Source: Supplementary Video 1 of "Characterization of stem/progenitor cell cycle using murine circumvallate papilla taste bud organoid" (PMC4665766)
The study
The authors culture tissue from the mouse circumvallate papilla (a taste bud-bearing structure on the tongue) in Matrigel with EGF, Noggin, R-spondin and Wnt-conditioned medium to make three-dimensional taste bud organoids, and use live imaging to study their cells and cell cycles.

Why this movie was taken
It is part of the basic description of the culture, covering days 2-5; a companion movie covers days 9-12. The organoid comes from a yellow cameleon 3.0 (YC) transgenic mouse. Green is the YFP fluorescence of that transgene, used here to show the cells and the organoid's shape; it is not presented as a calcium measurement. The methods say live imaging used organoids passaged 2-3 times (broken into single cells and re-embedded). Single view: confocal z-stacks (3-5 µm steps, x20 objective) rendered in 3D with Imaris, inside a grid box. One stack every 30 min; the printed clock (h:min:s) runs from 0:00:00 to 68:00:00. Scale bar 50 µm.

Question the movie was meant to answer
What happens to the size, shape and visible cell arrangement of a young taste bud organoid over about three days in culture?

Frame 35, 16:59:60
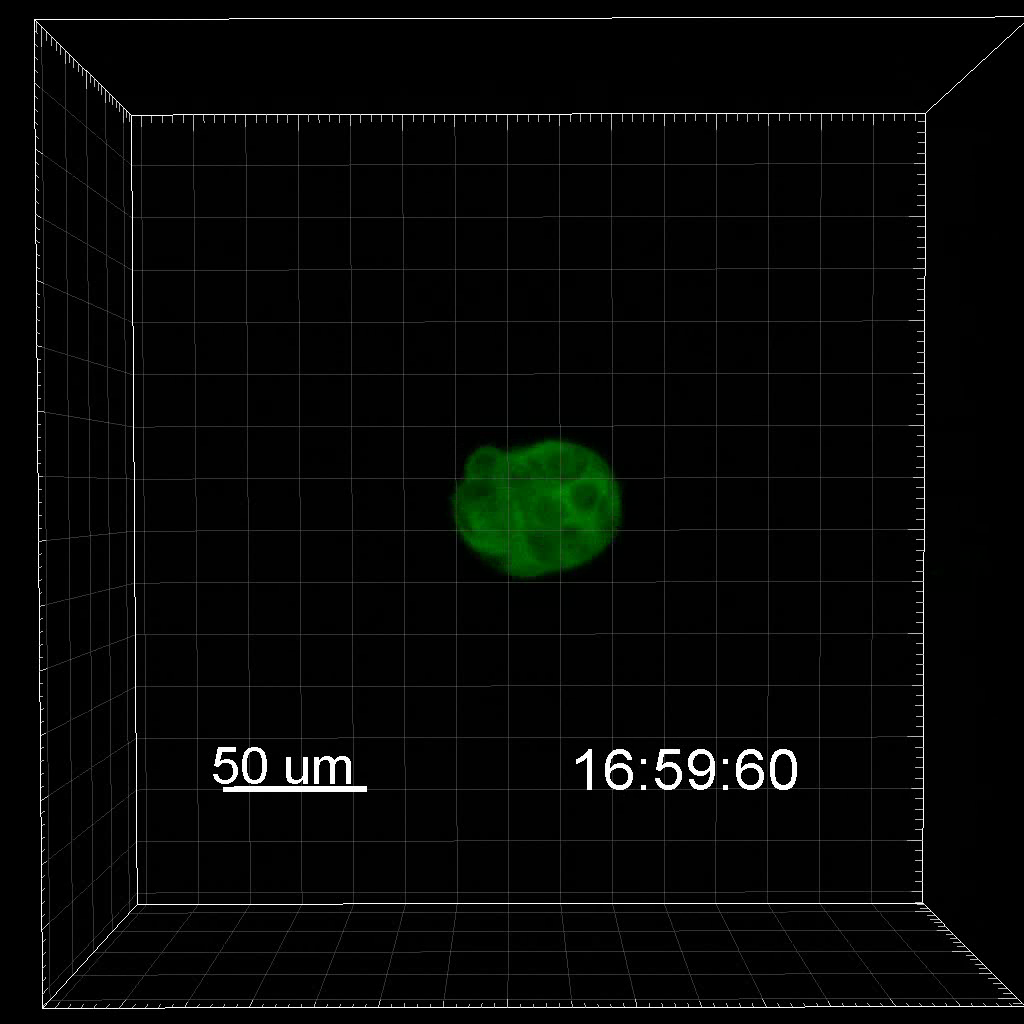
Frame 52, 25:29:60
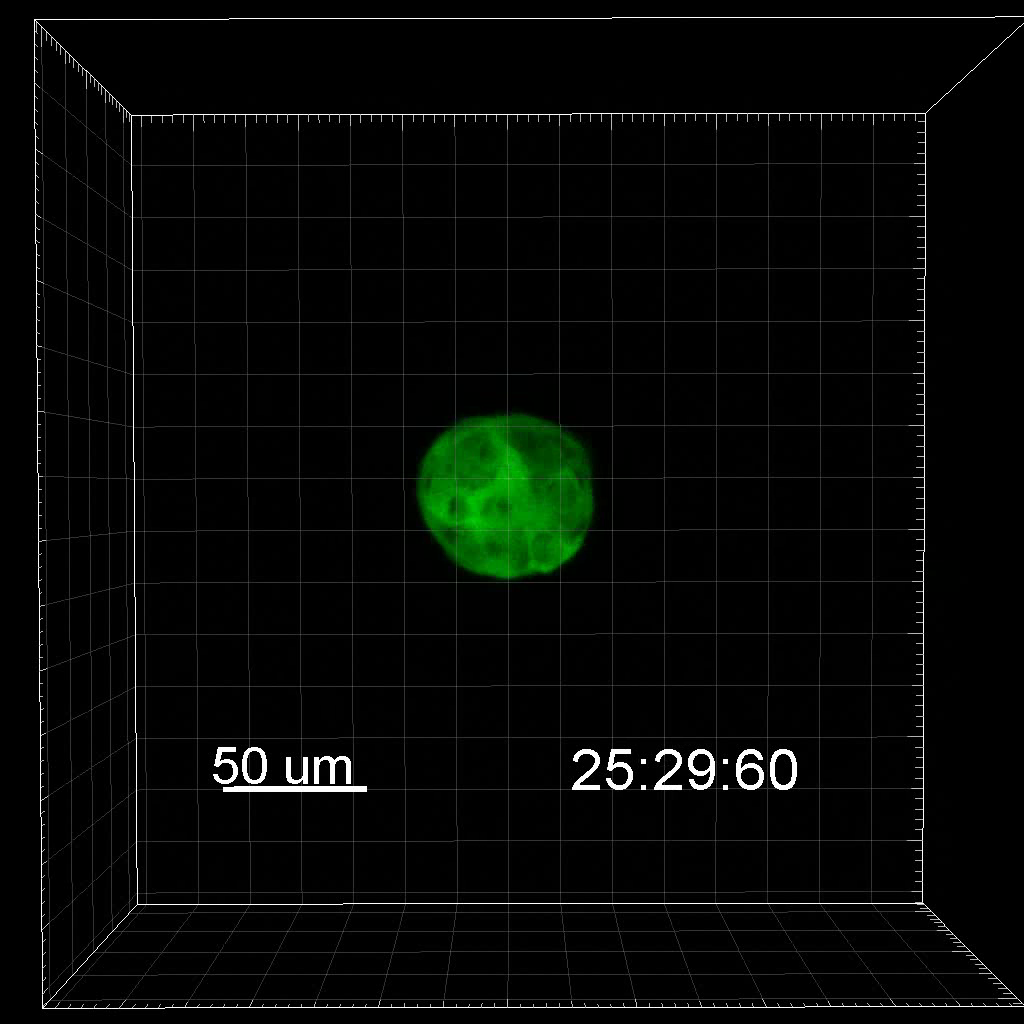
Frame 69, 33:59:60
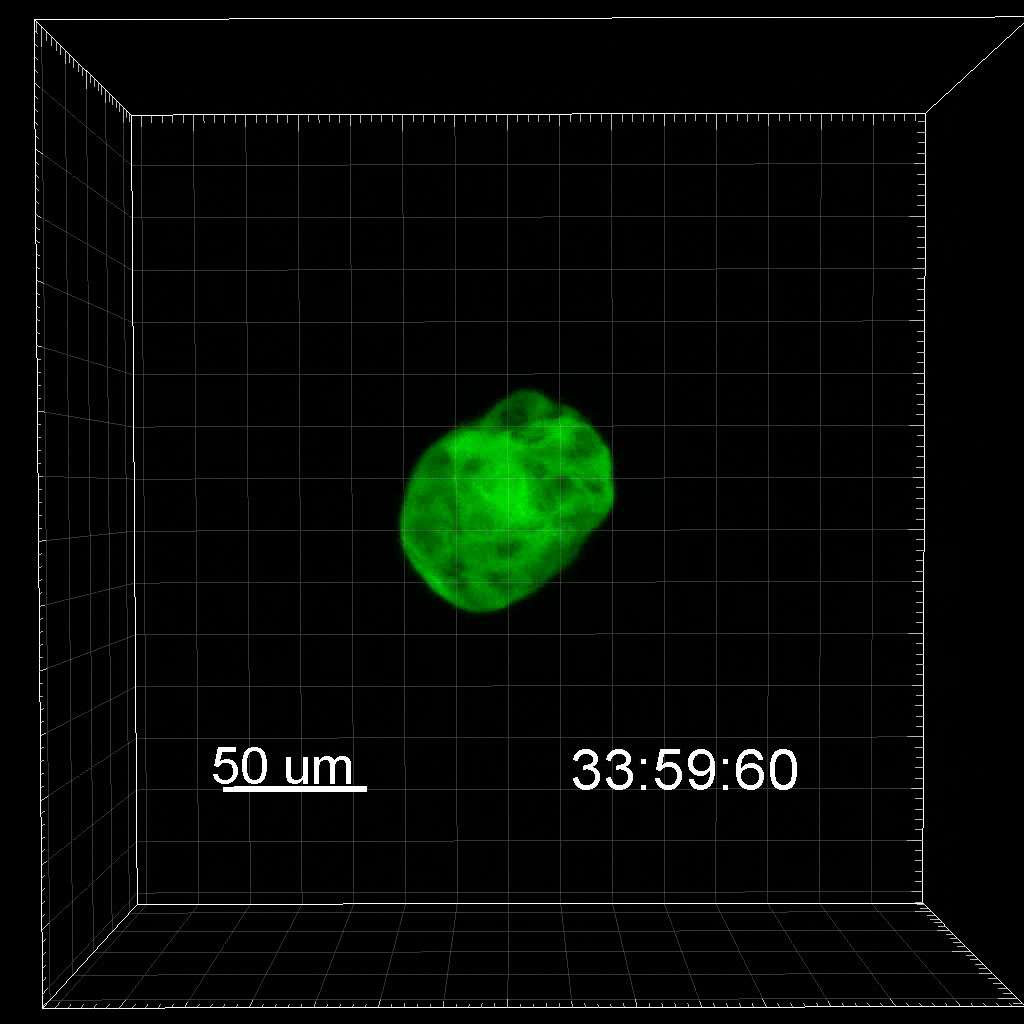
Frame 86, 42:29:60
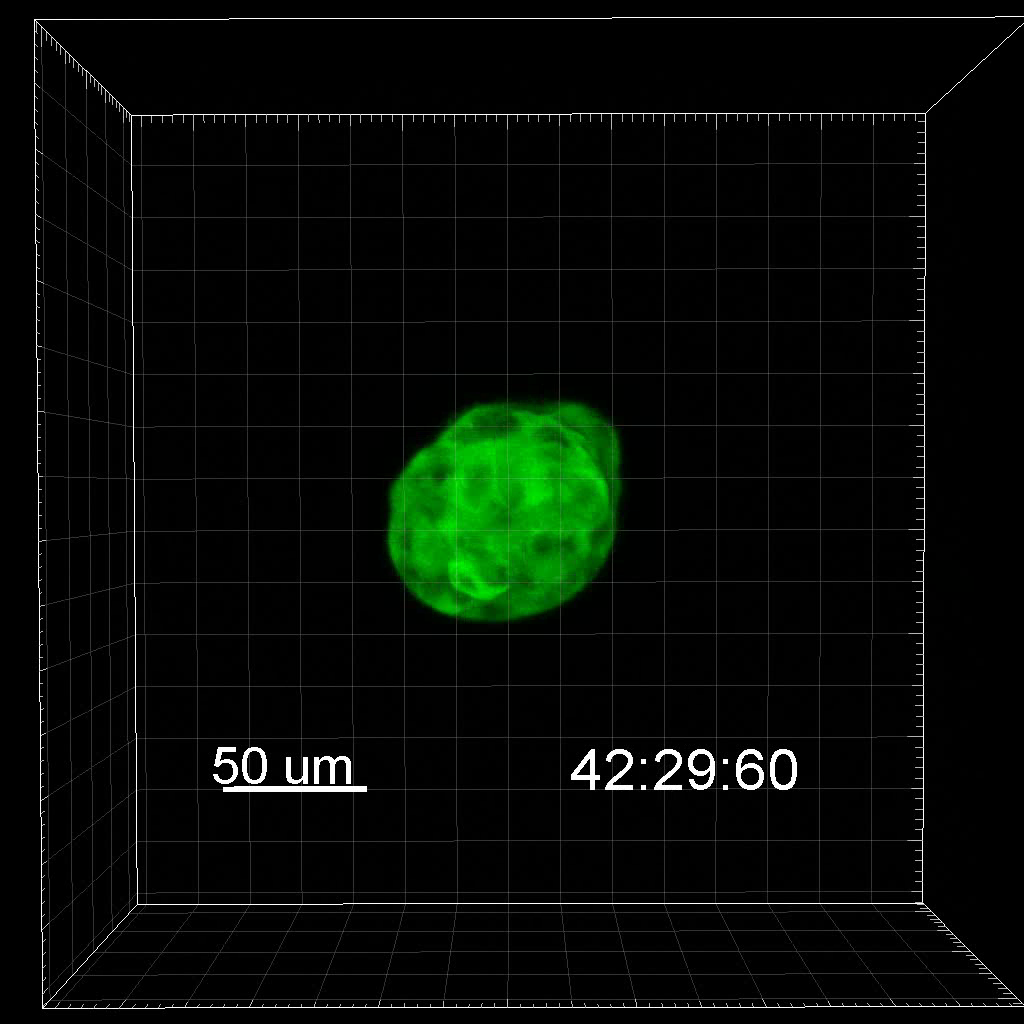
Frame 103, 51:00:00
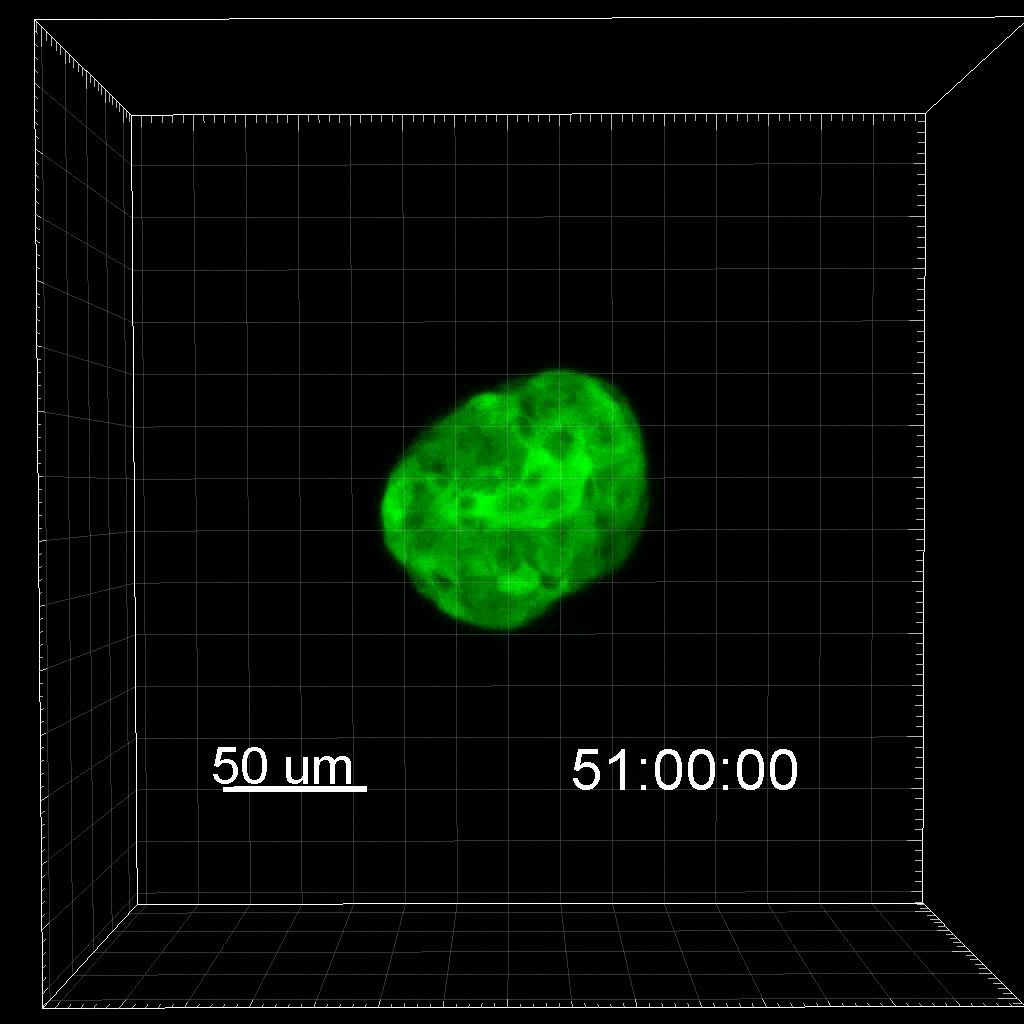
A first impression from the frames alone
Long collective turning that comes in bouts and then nearly stops. Frames: rim lobes, texture and outline travel round together from about 15:00 to 30:00 and again from 42:30 to 51:00. Turning is slower between the bouts and nearly absent after about 57:30, although the organoid keeps enlarging. Established: young mammary acini in basement-membrane gel rotate coherently. Inference: outer cells crawl on Matrigel or on matrix they have laid down, and turning ends as the cluster becomes larger and more oval, as polarity or matrix grip changes, or as the elongated shape jams in its cavity. The background does not mention rotation of taste progenitor organoids. The visible component is about the viewing axis, so tumbling about other axes could be missed.

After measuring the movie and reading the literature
One young taste organoid turns in bouts
One growing ball of mouse taste progenitor cells appeared to turn by roughly a third of a revolution twice, in the same direction, with a long pause between, and then almost stopped turning while it kept growing; three other organoids did not do this.

One young taste organoid, of four measured, appears to turn in two bouts. The tests that would settle it, nuclear tracks in 3D and beads in the gel, cannot be run on this movie. Registration over one to two and a half hours did not support a rigid turn.

I unwrapped each frame around the organoid's centre and asked how far its texture must be rotated to match the next. From 15 to 23 h the steps sum to about 125 degrees counter-clockwise, and from 42.5 to 51 h to about 115 degrees the same way. Without smoothing, 15 of 17 steps in each bout go that way. Between 30 and 42 h there is almost no net turn. After 51 h the organoid goes slowly backwards by 27 degrees, then forwards by 28. So the first reader was right about two bouts, but the interval is a stall and the end comes earlier than stated. Before 15 h nothing can be concluded.

In favour, the second bout is shared by all quadrants and the inner zone, is far above a mirror-image null, and appears in the outline as moving lobes. Masking the grid trims both bouts by about a tenth. Against, the quadrants disagree in the later part of the first bout, two-step turns do not add up well, a three-axis fit gives smaller turns in the second bout, and a lobe and a ring cell seem to part company. This is collective but non-rigid motion at best, and tumbling of a lobed body remains a serious rival.

What drives it is untested. Outer-cell crawling fits the rim speed of 7-10 um/h, near the speed the authors measured in buds. Size does not explain the stop, since turning restarted in a larger organoid. Ovalness fits some windows and not others.

It did not repeat in three other movies, measured about the viewing axis only.

The paper uses this movie to show growth. It reports motile outer-layer progenitors and, without saying so, plots circular cell tracks in an older bud. Rotation in gel is already reported for intestinal, pancreatic and mammary organoids. I found none for taste organoids. What is left as new is one further tissue, and one example of a stall and restart.

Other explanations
1. Tumbling of an irregular body, or lobes growing and regressing in sequence, that mimics turning: about 25%. For: failed longer registrations, closure errors, lobe and ring cell parting in frames 43-53, disagreeing quadrants in frames 41-50. Against: quadrants and inner zone agree in bout 2; the 3D fit is mainly view-axis.
2. Gel flow or stage movement: about 5%. Against: centroid SD only 2.5-3.4 um. No bead or neighbour is visible, and undocumented drift correction could also hold the centroid still, so it is not excluded.
3. Rendering artefact (camera turn, rotational drift correction): about 5%. Against: grid and box stay fixed, the texture deforms, and grid masking keeps both bouts.
Light damage or ageing could explain the late slowing; it is untested.

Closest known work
Nearest opened: PMC6514079 (passages): chicken intestinal organoids in Matrigel; rotation in most non-migrating organoids, neighbours differing. Same kind of movement; different species and tissue.
PMC7903752 (passages): 3D nuclear tracking shows monolayer rotation in pancreas and cholangiocarcinoma organoids, with one neighbour rotating and one not. Different tissue; stronger evidence than here.
PMC10903482 (passages): persistent rotation in human mammary alveoli in collagen. It cites Tanner 2012 and Wang 2013 on mammary acini, which I did not open.
PMC4665766 (source, passages and figures): circling tracks in older buds at similar speed; no whole-organoid turning, bouts or arrest in the passages read.
PMC4686989 (abstract only): model of coherent rotation under confinement.
Left as new: a taste organoid as a further tissue, and a stall and restart in one direction, in one organoid. Two searches found no report of it for taste or tongue organoids.

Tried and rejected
Grid lines as the source of the result: masking lowered both bouts by about 10% (138 to 125, 128 to 115 deg) but kept them.
Turning before frame 31: unresolved; mirror null almost as good, outline and nuclei ambiguous by eye.
'No backward step': dropped, because smoothing favours it; raw counts are given instead.
First measurement of other movies: wrong scale bars for Videos 2 and 3a and incomplete grid removal; replaced by a check.
Video 4a bud: disc misplaced, discarded.
Long-lag registration as a measure of turn: near null in the bouts.
Size-dependent stop: turning restarts at larger size. Ovalness-dependent stop: contradicted in part by slow turning at aspect ratio 1.13 in frames 48-60.

